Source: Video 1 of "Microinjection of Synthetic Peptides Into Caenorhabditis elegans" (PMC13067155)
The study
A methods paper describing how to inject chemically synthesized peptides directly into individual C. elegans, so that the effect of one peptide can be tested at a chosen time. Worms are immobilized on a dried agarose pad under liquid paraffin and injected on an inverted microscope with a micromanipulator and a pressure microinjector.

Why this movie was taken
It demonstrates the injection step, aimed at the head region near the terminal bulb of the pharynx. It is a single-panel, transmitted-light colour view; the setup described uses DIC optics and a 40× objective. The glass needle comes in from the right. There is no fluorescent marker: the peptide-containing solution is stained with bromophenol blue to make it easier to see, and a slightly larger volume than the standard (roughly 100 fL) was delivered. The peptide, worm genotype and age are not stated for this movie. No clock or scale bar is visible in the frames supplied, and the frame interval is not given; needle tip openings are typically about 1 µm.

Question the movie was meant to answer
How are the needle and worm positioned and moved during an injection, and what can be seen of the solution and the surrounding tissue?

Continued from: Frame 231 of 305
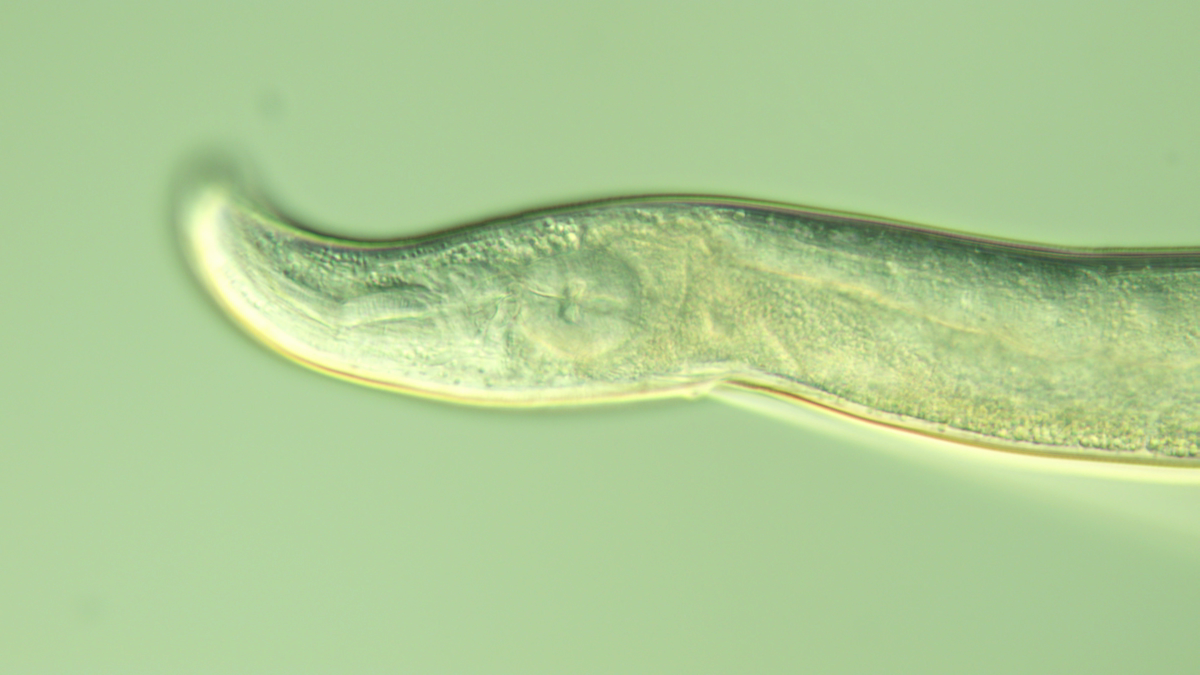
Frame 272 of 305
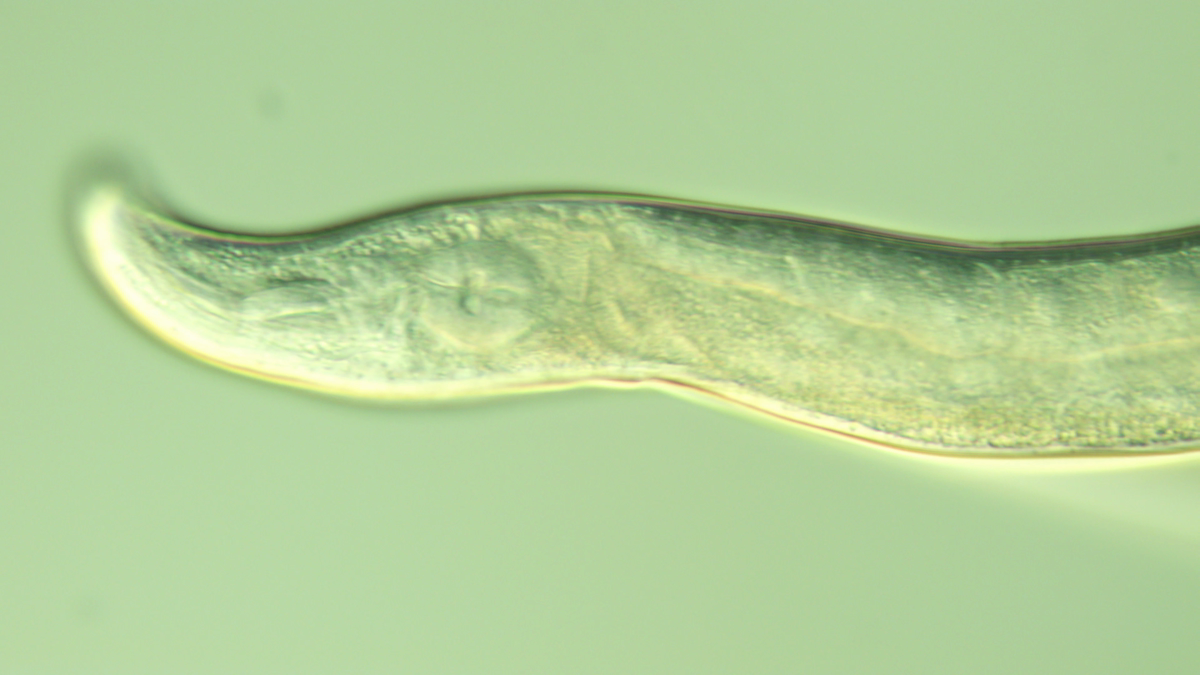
Fluid most likely enters the worm in this interval. Early on, a small pale dome appears abruptly inside the body, immediately beside where the tip should lie between terminal bulb and intestine, and it enlarges over the next few views to more than a third of the bulb's width. The granular tissue just above it becomes more compact and a few per cent darker. The animal is moving only slowly headward at the time, the wall still held at the needle, and the larger slide just before the hold raised no such dome, so simple unloading is a weaker explanation. Local filling of the pseudocoelomic pocket by injected solution, pushing intestinal tissue aside, fits best; fluid inside the hypodermis or an intestinal cell could look similar. It also supports a tip lodged inside.

No blue tint accompanies the swelling, so bromophenol blue does not trace the fluid here, perhaps because a tiny volume is too pale in so thin a layer.

The worm is then drawn headward much faster, with the head bend kept, as a stage movement would do. The cuticle lip gives way to a shallow, smooth hollow and the tip comes to lie close to the wall, so it is probably nearly out. The darkened patch remains as the worm moves. No leaking fluid or escaping tissue is visible.

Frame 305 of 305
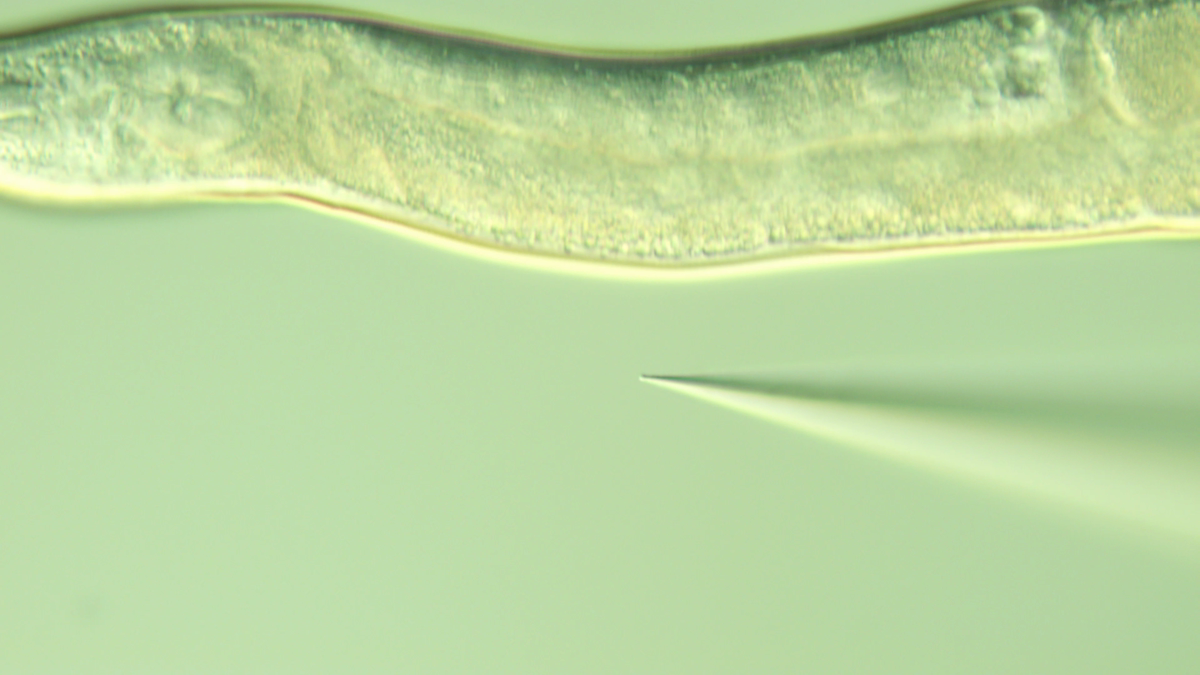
The worm is drawn off the needle and ends free of it. It keeps moving headward along the shallow line of the glass, then moves mainly sideways, leaving the whole tip exposed and widening the gap. The needle stays in place and the head end keeps its shape, so stage movement fits better than an escape contraction.

As the worm slides, the tip passes tailward along its side by more than a bulb's width, and the wall folds briefly against it again, with a pale trough like the one seen when the needle first loaded the body. This second indentation lies well behind the first entry region, so it is probably renewed contact and not the exit point. The hollow behind the bulb persists as a gentle bend, so recovery may be incomplete. No tissue clings to the tip and no fluid escapes; a micron-sized hole could close quickly under elastic cuticle.

The tissue between bulb and hollow stays slightly darker than before the pocket swelled, so that change outlasts the needle, as injected fluid or displaced gut tissue would. A vesicle-filled patch enters view farther back, possibly a coelomocyte or part of the gonad. The dark far flank fits DIC shading but could mask dilute bromophenol blue. No blue tint is distinct anywhere, so delivery rests on the local swelling, not on the dye.

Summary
The worm is a pressurised tube, in which a tough cuticle and body wall enclose the pseudocoelomic fluid around pharynx and gut. Peptide released there bypasses digestion and the cuticle barrier. The frame interval is unknown, so times are frame numbers; the file holds only 60 separate views, each repeated for about four to six frames, so its stop-and-go look is not the worm's behaviour. Through frame 54 the worm was carried as a rigid body toward a stationary tip. At about frames 59–69 the body wall met the glass behind the terminal bulb and dented. By 189 the worm had been pushed tailward along the needle: the cuticle folded into a lip, the far wall humped and the anterior gut lumen tilted. Easing headward by 206 relaxed the fold. A near-rest to 216 was followed by a small push to 227 and a slow drift back. Between 237 and 260 a pale dome swelled at the likely tip position, probably the injection. The worm was then drawn off and was free by 299. No pumping cycle or clear escape bending was seen, but views this sparse could miss fast pumps.

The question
Mostly answered. Positioning is clear: the needle stays fixed while the worm is brought sideways to it, pushed tailward onto it, eased back and held, then withdrawn, probably by stage movement. Insertion is very likely: the shaft does not move, so from about frame 107 to 266 the tip's position falls inside the body outline, with the fold up to nearly a bulb's width back along the glass and thin lines converging inward. The solution is seen only indirectly. A dome first appears at frame 243, enlarges to frame 260 and lies beside the tip's position; tissue above it dims by about 4% and stays dim after release. No blue tint marks it, so its identity as injected fluid is inferred. A 100 fL sphere would be just under 6 µm across, of the same order as the dome if the bulb is 20–25 µm wide. Surrounding tissue bends and partly recovers, without visible leakage.

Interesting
The dome appears between two neighbouring views while the worm moves only slightly, and tissue above it compacts. This suggests that the fluid first collects in a local pocket instead of spreading at once. I am fairly confident of the swelling, less of the compartment: pseudocoelom, hypodermis or a gut cell. A fluorescent tracer with tissue markers, and a no-pressure insertion as control, would decide.

The wall behind the bulb, convex in frame 1, is still concave in frame 305. Slow cuticle recovery, muscle contraction, lost pressure or sticking to agarose could explain this. Longer recordings could compare punctured, merely pressed, paralysed and cuticle-collagen-mutant worms.

The grinder changes from a slit to a branched figure between frames 78 and 98, as the needle loads the wall, and stays so after release. Body roll or focus is more likely than sustained bulb contraction; I am moderately confident. Focal stacks with a pharyngeal-muscle marker and calcium reporter would separate them.

The vesicle-filled patch farther back might be a coelomocyte, a scavenger cell that could shorten peptide exposure, or gonad. Confidence is low. A coelomocyte marker and labelled peptide would test identity and uptake.

